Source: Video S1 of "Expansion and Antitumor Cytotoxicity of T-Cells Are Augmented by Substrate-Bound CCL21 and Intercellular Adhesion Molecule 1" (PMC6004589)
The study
The authors culture mouse OT-I CD8+ T-cells, whose receptor recognises an ovalbumin peptide, on plain surfaces or surfaces coated with the chemokine CCL21 and the adhesion molecule ICAM1, and test how this affects T-cell number and function.

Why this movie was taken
It is a live killing assay. T-cells (unstained) were pre-cultured for 7 days, then placed with B16 mouse melanoma cells expressing GFP. Phase contrast (grey) is overlaid with GFP (green), which marks live B16 cells; dying target cells lose the green. Four panels, by the labels in the frames: A (top left), B16-GFP without ovalbumin, T-cells from an uncoated surface; B (top right), B16-ovalbumin-GFP, T-cells from an uncoated surface; C (bottom left), B16-ovalbumin-GFP, T-cells from CCL21 + ICAM1 + soluble IL-6; D (bottom right), the same targets, T-cells from CCL21 + ICAM1. The caption is inconsistent about C and D; the frame labels are followed here. Clock hh:mm:ss, 0 to 72 h; frame interval not stated. Scale bar 50 µm.

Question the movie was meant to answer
Do the target cells in each panel survive or die, and when, depending on ovalbumin expression and T-cell pre-culture?

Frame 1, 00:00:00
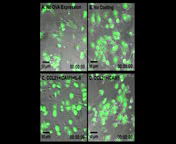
Each panel pits OT-I CD8+ T-cells against B16 melanoma cells. The OT-I receptor recognises one ovalbumin peptide, displayed on the MHC class I molecule H-2Kb. From other work, a T-cell that finds this complex grips the target, using LFA-1 bound to ICAM1, and delivers perforin and granzymes into the contact, or engages Fas; the target then undergoes apoptosis and its membrane fails. Leaking or degraded GFP should therefore report death. T-cells also release interferon-gamma, which can raise MHC I on neighbouring targets, while surviving B16 cells keep dividing, so the outcome is a race between killing and growth. Panel A removes the antigen; B, C and D keep it and vary only how the T-cells were reared.

At time zero the melanoma cells are alive in all four panels, retaining GFP. Many are rounded, singly or in clumps, probably because they were recently plated, while a few in A are already spread thin and dimmer, so low GFP there need not mean dying. Small unstained bodies beside the targets, clearest around the clumps in B and D, are probably T-cells, but contact cannot be resolved. A starts with fewer targets than the others, so each panel is best judged against its own start.

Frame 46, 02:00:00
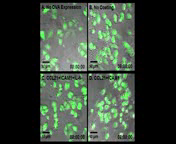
Over this interval, which the in-frame clock most likely puts at eight hours rather than two, the melanoma cells rearrange but no panel loses its GFP population. Killing has therefore not overtaken survival anywhere, even where ovalbumin is present. In A, targets shift position and gather at one edge. In B, the large clump loosens and its cells regroup. In C, targets stay bright, forming a chain and a ring-like cluster. Crawling, spreading and perhaps division could explain all of these.

D differs modestly: its dense clump gradually opens into smaller, rounder, separate cells, many with pale rims by the end, and beside it targets shrink into a row of small, round cells that still hold GFP. D's GFP-covered area slips by about a tenth, while those of the other panels hold or rise. Early T-cell attack could produce this, because apoptotic caspases dismantle adhesions and shrink the target before its membrane leaks GFP. Mitotic rounding or simple detachment remains possible, and T-cell contacts are still unresolved. A delay would fit time spent searching, or several sublethal hits per target, as reported when OT-I T-cells attack B16-ovalbumin cells in other work (PMC8410835).

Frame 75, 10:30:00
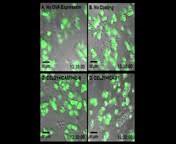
Killing of melanoma cells now appears to be under way in D. Where targets had shrunk into a row of small, round, GFP-positive cells, they turn pale-rimmed and lose GFP, leaving a growing granular, GFP-negative patch and gaps between the survivors. This makes T-cell attack a better reading of D's earlier rounding than mitosis. The patch is probably apoptotic fragments mixed with clustering T-cells, which the movie cannot separate; T-cells triggered by antigen often aggregate and can divide.

C shows what looks like a single death: one target separates from the chain, dims over about an hour, then loses its remaining GFP within about 20 minutes, giving way to a knot of small unstained bodies in the later part of the interval. Such fast loss fits membrane failure better than GFP turnover, though detachment is possible. Most neighbours stay bright.

B gathers granular material among its targets, suggesting T-cell engagement, but keeps most GFP. Targets in A persist, some spreading, as expected without antigen. D's lead may reflect more effective T-cells, or simply more of them locally.

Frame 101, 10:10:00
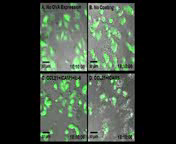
D's melanoma cells are now being lost much faster than survivors can replace them. Over about 4.7 hours (the in-frame clock probably runs from 13:30 to 18:10), the GFP-covered area falls by about two thirds. Targets near the first granular patch go first, then small groups across the panel shrink, turn pale-rimmed and lose GFP, each leaving granular remains. The largest clump shrinks from about 15:30, as granular bodies gather along one side, then breaks up and has lost most of its GFP by the end. Packing has not protected its cells: several separate, rounded targets in the upper half are still bright when it fails. Where T-cells arrive probably matters more than exposure. The acceleration could reflect serial killing, accumulated hits or T-cell division, none of which can be resolved.

In B, granular material spreads among the central targets and a few cells round up, but most keep GFP, so engagement has so far produced little net killing.

C's knot of small bodies loosens and disperses, which fits motile T-cells moving on better than inert debris. A second loss follows below C's central group: one target shrinks to a small bright body, vanishes, and small bodies then appear nearby. Most C targets survive. A's antigen-free cells persist and many elongate, so D's loss is unlikely to come from culture conditions alone.

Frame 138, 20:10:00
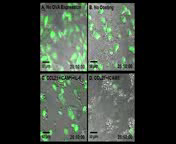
D's T-cells have almost finished clearing their targets. Over about seven hours (the in-frame clock seems to run from 18:10 to roughly 25:10), the last rounded melanoma cells shrink and lose GFP, most within the first four to five hours. Two are left: a dim one beside a small-cell cluster and a still bright one at the corner of the field. The loose granular strands then gather into compact, GFP-negative clusters. Such regathering suggests living T-cells aggregating rather than debris alone, perhaps through LFA-1 and ICAM1 as activated CD8+ T-cells do in mouse melanoma (PMC6143661), though apoptotic fragments are probably trapped among them.

B and C now both show net killing, and at the same pace: each loses about half of its GFP-covered area. In B, targets thin out, especially in the lower half, while granular material spreads between the remaining bright cells. In C, the left-edge group and upper clump break up, small bodies gather around a few cells, and some targets dim and stretch. T-cells from the uncoated surface, and those labelled as reared with IL-6, therefore appear able to kill, but later and less completely than D's. Detachment or migration could contribute.

A's antigen-free cells persist and fill more of their field, consistent with spreading and growth, so survival still tracks absence of ovalbumin.

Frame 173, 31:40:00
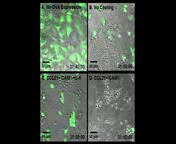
Without ovalbumin, A's melanoma cells grow towards a continuous sheet: over roughly 6.5 hours (in-frame clock about 25:10 to 31:40), spread and elongated cells crawl into the central gap and largely fill it. Migration, flattening and probably division contribute, and nothing suggests effective T-cell killing.

B's T-cells keep eliminating targets. The lower half loses most GFP-positive cells, then a central group dims and fragments as small granular bodies crowd around it. This spreading carpet probably combines T-cells, perhaps proliferating, with apoptotic debris. The gradual loss suggests slower killing, not incapacity.

C also loses targets, mainly in the upper part and along one side, but two lower groups merge into a bright, persistent column, so control there remains partial.

In D, clusters repeatedly loosen, shift and regroup, strengthening the view that they contain living, motile T-cells. One dim survivor disappears; another keeps GFP despite small cells massed beside it, so contact need not mean immediate death.

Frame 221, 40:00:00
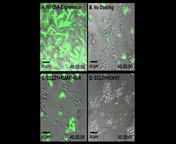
D's T-cells finish clearing the visible field: the last GFP-positive melanoma cell, already hemmed in by small cells, loses its signal within about the first 1.5 hours. Its earlier survival was therefore a delay rather than lasting resistance. With no GFP-positive targets left in view, the small-cell clusters still shift and regroup, so many are probably living T-cells, mixed with debris.

B's T-cells keep killing slowly. The target at the left side dims first and small bodies remain where it lay; the elongated upper target then shrinks and disappears around mid-interval. The central group persists only as a dim remnant among small bodies, while a few peripheral cells stay bright, some rounder than before.

C stops losing ground. Its large column first compacts, then small bodies appear at its upper end and it becomes ragged, with dark gaps, while a neighbouring target joins its lower end. The column's GFP is not reduced and even rises by about a fifth, so the loosening is better read as cells changing their adhesion, with the added neighbour, than as killing; T-cells may be touching it without effect.

A's antigen-free cells pack into a dense, spindle-shaped layer, their GFP spreading from about half to four fifths of the field, so growth still outpaces any loss.

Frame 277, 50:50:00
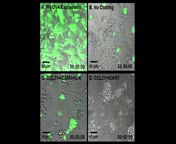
C's surviving melanoma cells now hold their ground in one cluster while T-cells remove more exposed targets. Two cells near the top lose most of their GFP at about 46 to 47 hours, one leaving a faint remnant for another two hours or so; small bodies appear around the other, and the left-edge target fades. The large column instead stays bright and contracts into a compact head with a tail, as remodelling of its adhesions would produce. A pale-rimmed knot of small bodies grows beside the tail, possibly T-cells clustering around dying targets.

B's central remnant loses GFP within about two hours, but peripheral targets persist, so killing has slowed. A dim, flat body beside the old central cluster stretches out, then at about 50 hours rounds within ten minutes or so into a small GFP-positive cell, probably a survivor preparing to divide or beginning to die; shortly afterwards the lower target also shrinks and shifts.

A's confluent cells exchange spindles for broader, more crowded shapes, and a few pale-rimmed cells could be mitotic or dying. D remains target-free; its clusters keep shifting, consistent with living T-cells.

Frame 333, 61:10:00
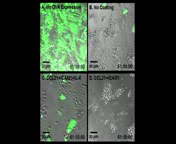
After a lull, B's T-cells kill again. The small rounded melanoma cell beside the old central cluster and the lower target both lose GFP by about 54 hours. The left target and one at the lower right edge follow by about 56 hours, and small bodies gather where the latter lay. The small cell's rounding is therefore better read as dying than dividing. By the end, the upper survivor has shrunk and rounded, possibly under attack, while a right-edge cell persists. Several losses so close together could reflect accumulated sublethal hits or more T-cells.

C's column survives but draws into a compact mass as its tail breaks up, with pale small bodies at the lower end; retraction and local killing both fit. The adjacent knot disperses by about 56 hours, suggesting motile T-cells. The dim middle target flattens and stretches but keeps about the same total GFP, so it gives no sign of dying.

A's antigen-free cells stay confluent, realigning into spindles. D remains target-free, its clusters shifting only modestly.

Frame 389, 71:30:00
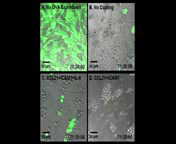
The T-cells in B and C end the assay without clearing their ovalbumin-bearing targets. B's last two melanoma cells keep GFP throughout, so the upper cell's earlier rounding did not lead to prompt death. Too few T-cells nearby, exhaustion or antigen loss could explain this, but the movie cannot distinguish them.

In C, the upper target resolves into two small round bodies by about 64:40, both bright to the end. Division is plausible, but their failure to respread, and a combined GFP signal about a quarter lower than before, also fit stressed cells or two neighbours separating. The target near the top loses GFP by about 69 hours, leaving clustered small bodies, probably another kill. The column extends a projection and becomes lumpier yet stays bright, and the dim middle target persists.

A's antigen-free layer stays confluent; a patch of rounded cells around 66 hours later flattens, perhaps after mitosis. D stays target-free, its clusters partly loosening. Survival therefore still follows antigen and T-cell rearing, though each panel shows only one field.

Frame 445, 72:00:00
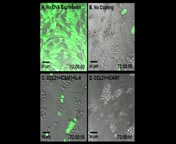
The assay ends in the state it had already reached: half an hour brings no clear new kill, and the picture then holds at 72:00. B's upper melanoma cell stretches from round to oblong while keeping its GFP. This weakens the idea that its rounding marked T-cell attack and fits a live cell changing its adhesion. A thin GFP-positive sliver also appears at B's lower edge, probably part of a cell just outside the field, so my "last two" survivors counted only those in view.

C's column smooths and keeps a bright round body at its upper end, while small bodies nearby shift, consistent with motile T-cells. A's layer stays confluent and D stays target-free.

Overall, targets without ovalbumin outgrow any loss, D's T-cells clear theirs by about 33 hours, and B's and C's kill more slowly and incompletely. Whether D's advantage reflects T-cell number, potency or local density cannot be resolved here.

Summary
OT-I T-cells recognise ovalbumin peptide on H-2Kb. From other work, they then kill with perforin and granzymes or through Fas, so loss of GFP reports melanoma death, although detachment can mimic it. The outcome is a race between killing and tumour growth.

All panels begin with live targets. D's targets round up and separate over the first hours, and their GFP-covered area has halved by about 16 hours. By 18:10 on the in-frame clock (the frame labelled 10:10), few remain among granular remains, and the last in view loses GFP by about 33 hours. Small cells keep clustering and shifting there, so many are probably living T-cells.

B and C lose targets later and along almost the same course: both have lost about half of their GFP-covered area by 25 to 26 hours and most of it by 31:40. They then diverge. B loses more targets until about 56 hours, while C holds a bright column and loses single cells until about 69 hours. Both keep a few GFP-positive cells at 72 hours. A's antigen-free cells cover about half their field by 31:40, form a near-continuous layer by about 40 hours and remain confluent.

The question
The movie answers this partly. Targets lacking ovalbumin survive and expand (A, 31:40 to 72:00), whereas targets with it mostly die under equally reared T-cells (B, 31:40 and 61:10), which supports antigen dependence. T-cells labelled CCL21 + ICAM1 kill earliest and clear the field (D, 18:10 and 31:40). Those labelled with added IL-6 kill at the same pace as uncoated ones to about 32 hours and leave the largest surviving group (C, 61:10 and 72:00).

Each condition has one field, starting densities differ, and coated T-cells lack an antigen-free control. Potency therefore cannot be separated from number, and the C/D caption conflict leaves IL-6's role insecure. In a related later study of OT-I cells and B16-ovalbumin targets, CCL21 + ICAM1 rearing was inferred from a model to speed hit delivery (PMC13670589); this movie cannot test that.

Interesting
1. Survivors in B and C fail to repopulate open space between 31:40 and 72:00, while A becomes confluent. T-cell interferon-gamma and TNF, which can arrest melanoma cells (PMC9103004), may stop growth, though continuing kills could offset division. Moderate confidence in the pattern, low in the cause. Test: block the cytokines and track divisions with a cell-cycle reporter.

2. Packing does not protect D's targets: the largest clump has lost most of its GFP by about 18 hours, while several separate rounded cells stay bright one to four hours longer and the last target survives about eight hours beside massed small cells. Death may depend on local T-cell density and on several accumulated hits, as other work proposes (PMC8410835, PMC13670589). C's dense column does persist, so packing might matter where T-cells are fewer or weaker. Good confidence in the order, low in the mechanism. Test: label T-cells, count contacts per target, and image calcium and caspase in single cells and clumps.

3. After clearance, D's small cells form compact, shifting clusters, while B's remain more carpet-like. Rearing may change T-cell adhesion or proliferation, but density and debris could explain it. Low confidence. Test: label T-cells with a division dye and a death marker, match their numbers, and block LFA-1.

